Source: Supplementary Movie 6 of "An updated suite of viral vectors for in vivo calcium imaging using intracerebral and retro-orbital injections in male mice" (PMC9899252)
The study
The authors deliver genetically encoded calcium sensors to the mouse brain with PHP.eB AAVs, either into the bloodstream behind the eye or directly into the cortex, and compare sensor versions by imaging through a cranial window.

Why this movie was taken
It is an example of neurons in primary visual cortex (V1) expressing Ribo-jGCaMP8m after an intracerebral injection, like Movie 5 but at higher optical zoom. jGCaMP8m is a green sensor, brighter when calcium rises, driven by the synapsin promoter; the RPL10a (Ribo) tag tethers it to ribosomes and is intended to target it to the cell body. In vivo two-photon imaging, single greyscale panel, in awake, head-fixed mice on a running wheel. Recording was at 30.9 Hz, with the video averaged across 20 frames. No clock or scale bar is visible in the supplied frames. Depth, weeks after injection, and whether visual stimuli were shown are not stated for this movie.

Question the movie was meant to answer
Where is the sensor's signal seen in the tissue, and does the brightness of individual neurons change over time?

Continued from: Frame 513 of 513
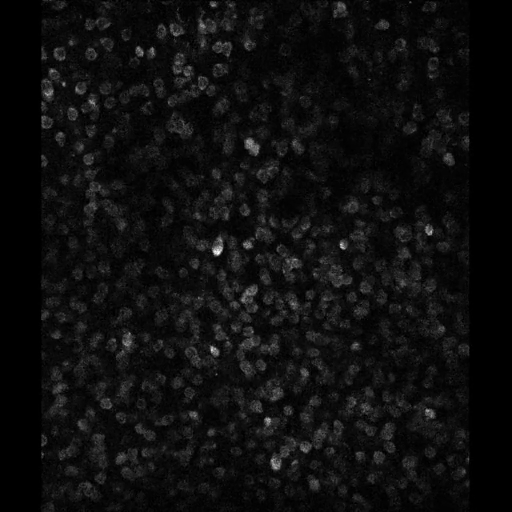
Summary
V1 neurons make a ribosome-tethered calcium sensor. Spikes admit calcium, the sensor brightens, and pumps, exchangers and buffering lower calcium again. Spikes themselves are not seen here.

Throughout, most somata stayed dim while scattered neurons brightened and faded. The brightest soma at frame 1 faded by frame 21. One neuron surged about fourfold to the brightest in the field by frame 187 and fell by half by frame 201. Some cells reactivated between frames 443 and 507, and a previously dim neuron was just lighting up at frame 513.

Twice, for frames of about 20–58 and 205–315, the tissue sat at a slightly different depth: faint outlines changed across the whole field, then reverted. Many cells brightened by a third or more while others dimmed. A compact soma that looked highly active was bright in exactly these two periods, so its rise and fall mainly report focus. Individual transients continued on top of this, as in the sequence at frames 231–247.

No clock is visible. The shortest events and the image noise both persist for about seven to eight displayed frames. If that is the 20-frame (0.65 s) average, the movie spans very roughly 45 s. True transient durations below the averaging window remain unknown.

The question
The movie answers both parts clearly, although it only partly establishes why brightness changes. Signal sits mainly in cell bodies, often as rings around dimmer centres, with dark neuropil and few traceable processes. Local background is about a fifth of soma signal here. In the paper's Movie 1 (untethered jGCaMP8m, injected behind the eye) it is about two-fifths, with bright neuropil and visible processes. This fits the tag working, but route, depth and display also differ.

Individual neurons do change. During steady-depth stretches, about 30 of some 650 detected spots rose by more than 60%. The rise and fall across frames 187–201, the contrast between touching cells at 239, the rise and fall around 361 and the double rises between 443 and 507 are strongest, because neighbours and depth held steady. Without electrical recording, spiking is inferred.

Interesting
First, a few somata, including an oval cell and a touching pair, are bright at frames 1, 201, 231, 315 and 513. They could be tonically active, fast-spiking interneurons, strong expressers or stressed cells with sensor in the nucleus. I am confident of the persistence, not the cause; the pair also brightens with the change of depth. A calcium-insensitive red reference, interneuron labelling and nuclear staining would separate these.

Second, the two changes of depth may be running bouts. In mouse V1, running bouts have been linked to axial shifts that make some structures brighter and others dimmer [PMC7318612], and locomotion also raises activity in several cell types [PMC5030095]. Here the edges of the field shift sideways by a fraction of a cell width in the same periods. I hold the depth change with high confidence and running with moderate confidence. Wheel speed, volumetric imaging and a static reference marker would test it and show how much real activity is added.

Third, the oval, persistently bright soma is brightest at its lower end at frames 1 and 513. Ribosome-rich cytoplasm may gather beside an off-centre nucleus, or calcium may be locally higher. I favour the first, moderately. A z-stack with nuclear and ribosomal labels would help distinguish these.

